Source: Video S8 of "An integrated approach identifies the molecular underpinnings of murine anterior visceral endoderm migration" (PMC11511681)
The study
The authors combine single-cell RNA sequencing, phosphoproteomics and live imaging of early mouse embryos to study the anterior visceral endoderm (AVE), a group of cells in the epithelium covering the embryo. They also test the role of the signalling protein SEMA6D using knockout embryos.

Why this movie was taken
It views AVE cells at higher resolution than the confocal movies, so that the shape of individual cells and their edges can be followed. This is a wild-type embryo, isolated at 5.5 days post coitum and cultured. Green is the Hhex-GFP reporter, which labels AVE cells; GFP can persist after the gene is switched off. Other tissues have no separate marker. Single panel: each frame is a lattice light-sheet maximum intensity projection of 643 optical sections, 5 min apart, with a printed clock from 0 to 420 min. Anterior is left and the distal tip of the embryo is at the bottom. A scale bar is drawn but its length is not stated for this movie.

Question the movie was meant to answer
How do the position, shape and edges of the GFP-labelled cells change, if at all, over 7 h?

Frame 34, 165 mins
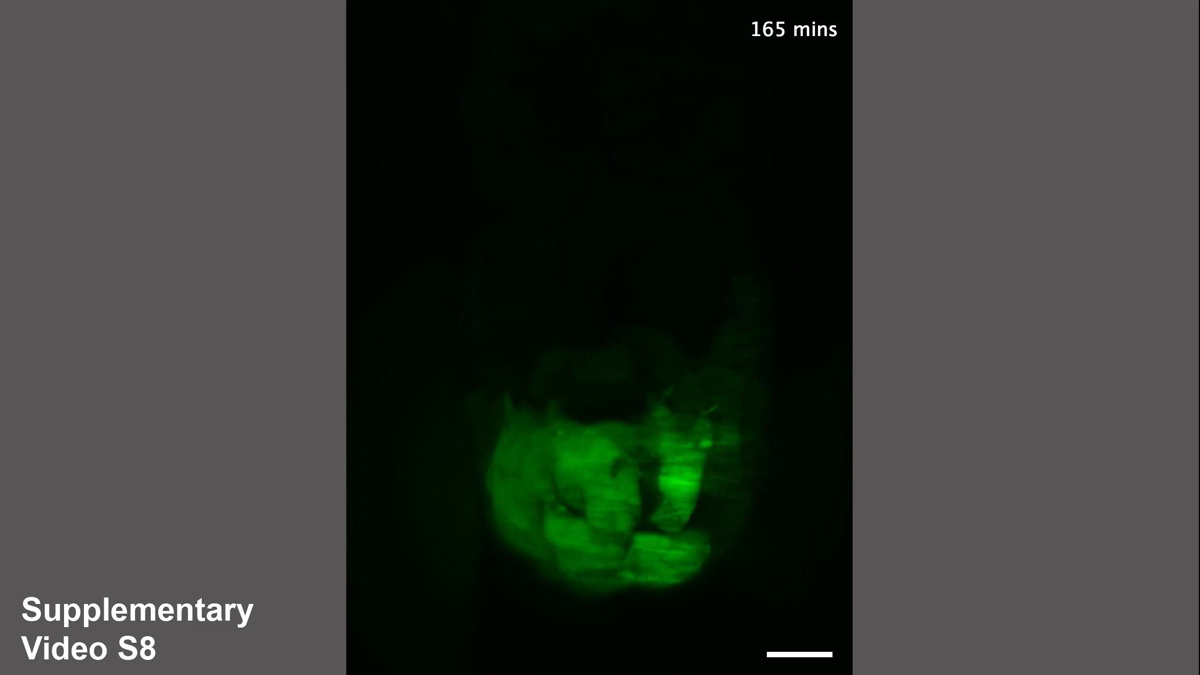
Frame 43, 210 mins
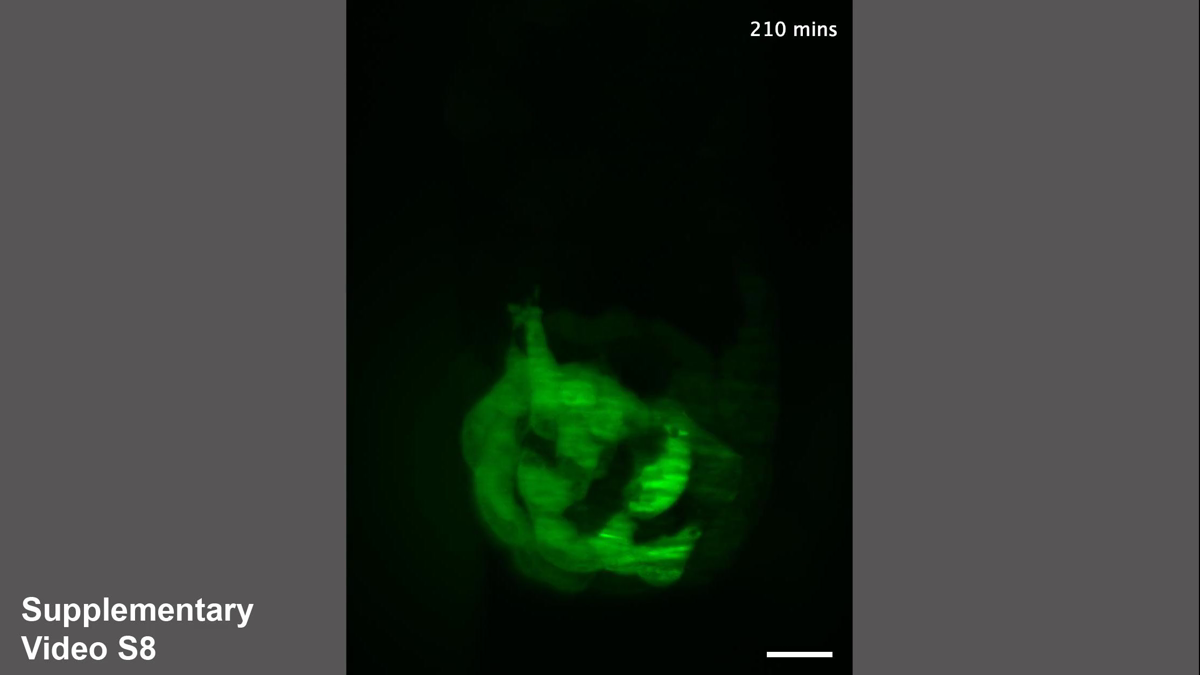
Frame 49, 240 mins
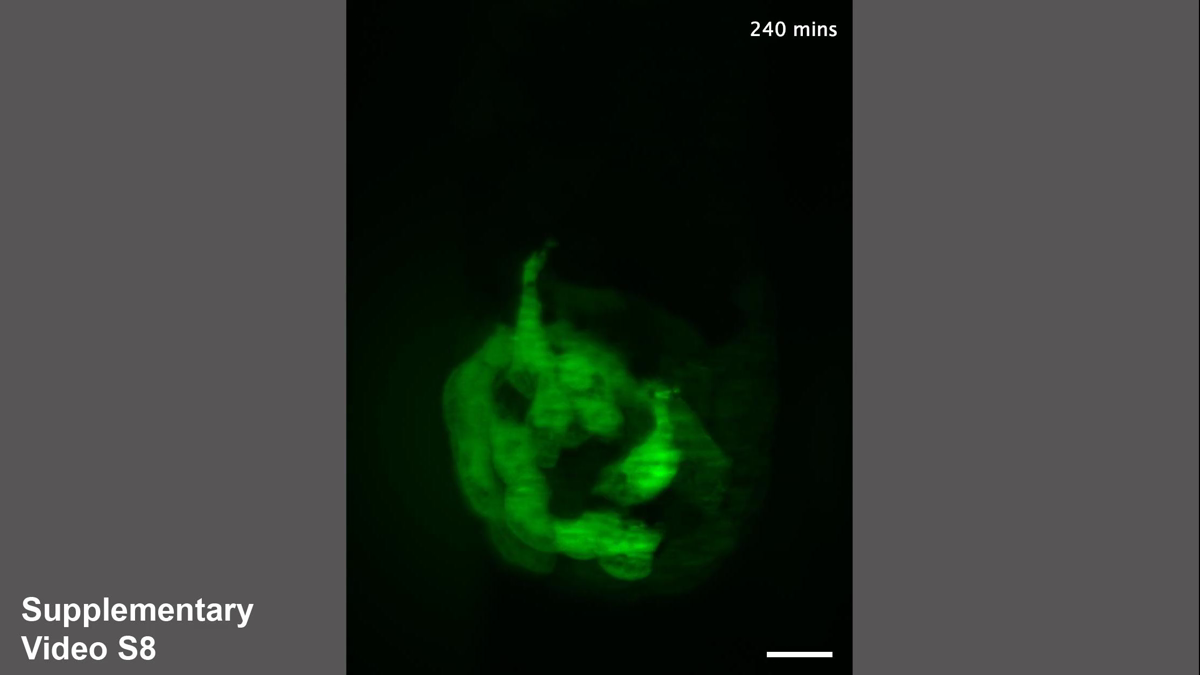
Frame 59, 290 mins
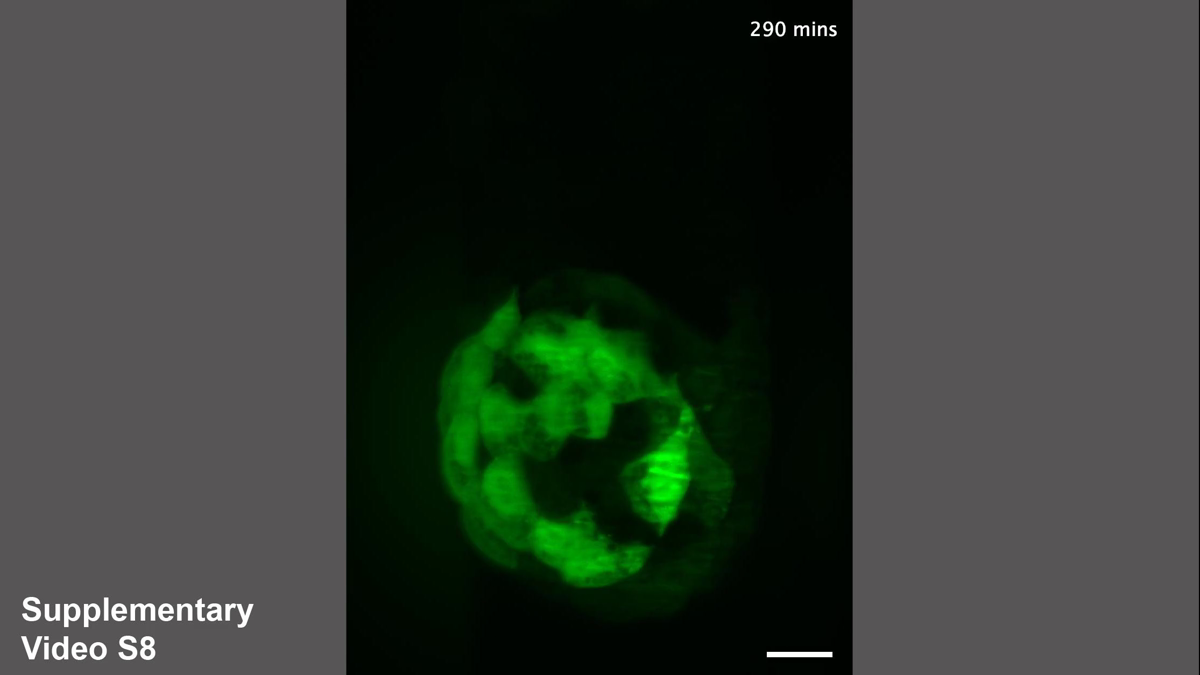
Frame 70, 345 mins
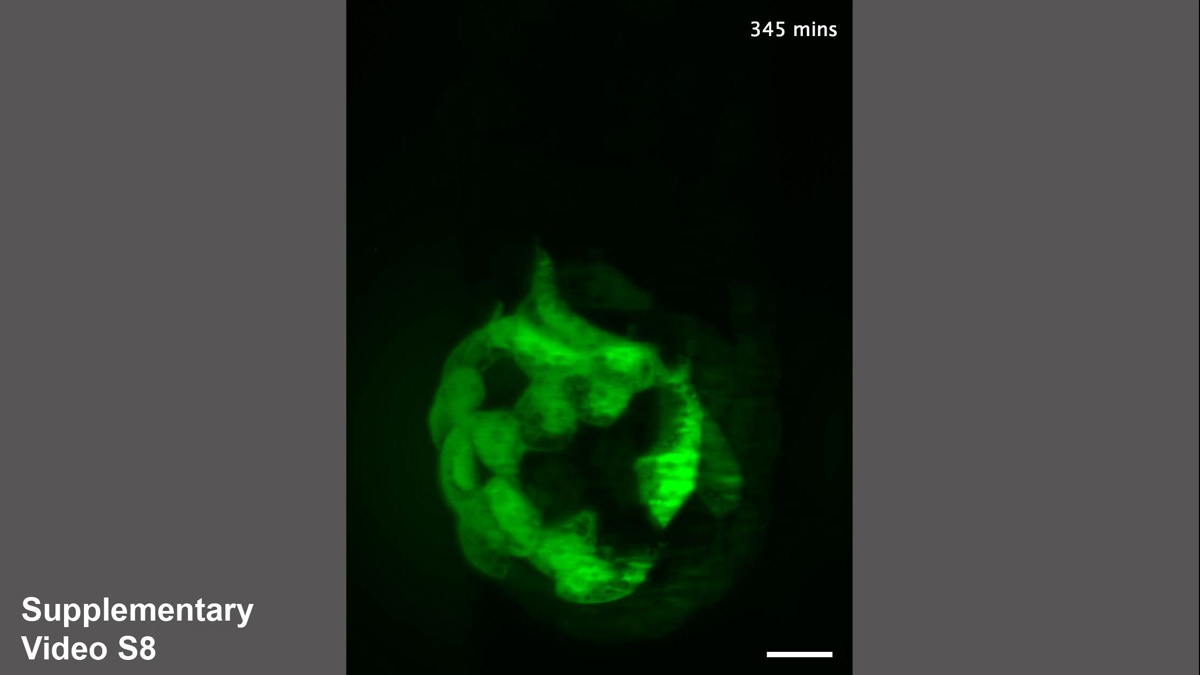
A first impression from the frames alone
Neighbouring front cells seem to take turns holding the long protrusion. Seen: two spikes stand side by side at 180 min. The central one becomes the long finger (190-245 min) while its anterior neighbour shrinks to a stub by about 230 min. As the finger thins and is lost (250-265 min), the anterior-flank cone rises; it is pointed again at 290-320 min. When the second central finger takes over (335-345 min) the flank point shrinks again. Inference: the two sites may inhibit each other, through tension, shared substrate or contact signalling, so leadership passes back and forth within the epithelium. The notes treat these as separate probes. Only about two exchanges are visible, so chance is possible.

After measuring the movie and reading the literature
No clear turn-taking between neighbouring cell fingers
In one mouse embryo movie, two neighbouring protrusions grow and shrink at different times, but their measured lengths show no reliable see-saw, and one pair in one embryo is too little to show that the cells take turns.

Tests that could not be run come first: one GFP colour in a maximum projection does not show which cell owns each protrusion, and only one lattice movie is supplied. Everything below is one pair of sites in one embryo, with two proposed exchanges.

The anterior visceral endoderm moves as an epithelium whose front cells send long basal protrusions ahead. The events the first reader listed can be seen: two spikes at 180 min; a long central finger to about 250 min; a flank stub by 230-240 min; loss of the finger by 265 min; a pointed flank at 285-320 min; a second central finger at 335-345 min.

The turn-taking pattern is weaker. The flank is still a separate 28-29 px lobe at 220-225 min, when the central finger is near its maximum of 87 px. It is back as a 14-15 px cone by 245-255 min, before the finger is gone, and both then collapse by 275 min.

On recheck I found that some measuring windows had caught the neighbouring protrusion, at 195, 200 and 215 min among others. I therefore withdraw the claim that both lengthened together at 190-215 min. With those frames removed, the correlation is between -0.05 and +0.06 at four thresholds, and 6 of 8 large paired steps go the same way. One scoring speaks against me: counting the flank only where a valley separates it gives about -0.28 at three of four thresholds, p 0.08-0.23. That scoring is biased downward and not significant, but a weak see-saw remains possible. A strong one would have been detected: a synthetic see-saw gave -0.86.

Video S7 is the only other live movie I could use. By eye, its Sema6d-KO panel shows two neighbouring cones rising together before one shrinks, and no repeated exchange. Videos S5 and S6 are fixed embryos.

The best reading, about 65%, is that each front cell extends and retracts without fixed timing relative to its neighbour. That is inference. It fits the nearest paper: several leading cells protrude simultaneously, each protrusion lasting 1-2.5 h and extending, partly retracting and extending again. The source paper describes emergence and retraction and plots only maximum length; Fig. 6I appears to show this finger, and neither supplement, by keyword, reports neighbour timing. What is left as new is only a null result in one pair. Mosaic membrane labels in 3D, in several embryos, would decide.

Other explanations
1. Mutual inhibition or leadership exchange (first reader). For: flank falls after 225 min while the finger persists; flank peak at 295 min with the finger absent; negative lean in separate-lobe scoring. Against: the measurements above; two events. No perturbation in this movie. About 15%.
2. Contact-linked collapse. For: tips are side by side or bridged at 205-215 min in projection and the flank later collapses; one cone of the KO pair in S7 also shrinks. Against: flank is still 28-29 px at 220-225 min, contact in depth not shown, these frames are the ambiguous ones, n = 1 wild-type event. About 7%.
3. Identity or projection error: the flank strand at 195-215 min may be a side branch of the finger; the two central fingers (x about 530 and 545) may belong to different cells. One colour, no depth. About 13% as the main explanation, and it limits all readings.
4. Drift, brightening or saturation: lengths are front-relative and thresholds scaled; does not explain the events. Under 1%.

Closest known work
PMC2914637 (opened; Rac1 and AVE migration) is nearest: 5-7 leading Hex-GFP cells send parallel long basal lamellar protrusions, four of them simultaneously in Fig. 7A; most extend, partly retract and extend again; each lasts 1-2.5 h. Same: cells, protrusions, cycle. Differs: no pairwise timing test in the passages read. Left as new here: only a null pair test in one embryo.
PMC5450328 (opened): front AVE protrusions highly dynamic, about an hour. No neighbour analysis in the passages read.
PMC4216468 (opened; review): basal projections in the direction of migration; passages read do not mention alternation.
PMC6718686 (not opened, abstract): border cells restrict protrusion to the leader; another system.
PMC2762315 (not opened, abstract): tip/stalk lateral inhibition and oscillation in vessels; analogy only.
No turn-taking in the AVE was found in these searches.

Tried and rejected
Front-contour peaks missed the flank beside the wide finger, so hand-set windows were used. The edge check showed some windows catching the neighbour, so the 190-215 min co-growth numbers were withdrawn and all tests repeated. Other tests: four thresholds, detrending, circular shifts, phase-randomised surrogates, sub-windows, dropping frames 40-44 (r = -0.03), a synthetic positive control, lags of -40 to +40 min. The largest lag correlation is positive (0.56, flank leading 30-35 min) but rests on two peaks, includes contaminated frames and is uncorrected for the search; not claimed.

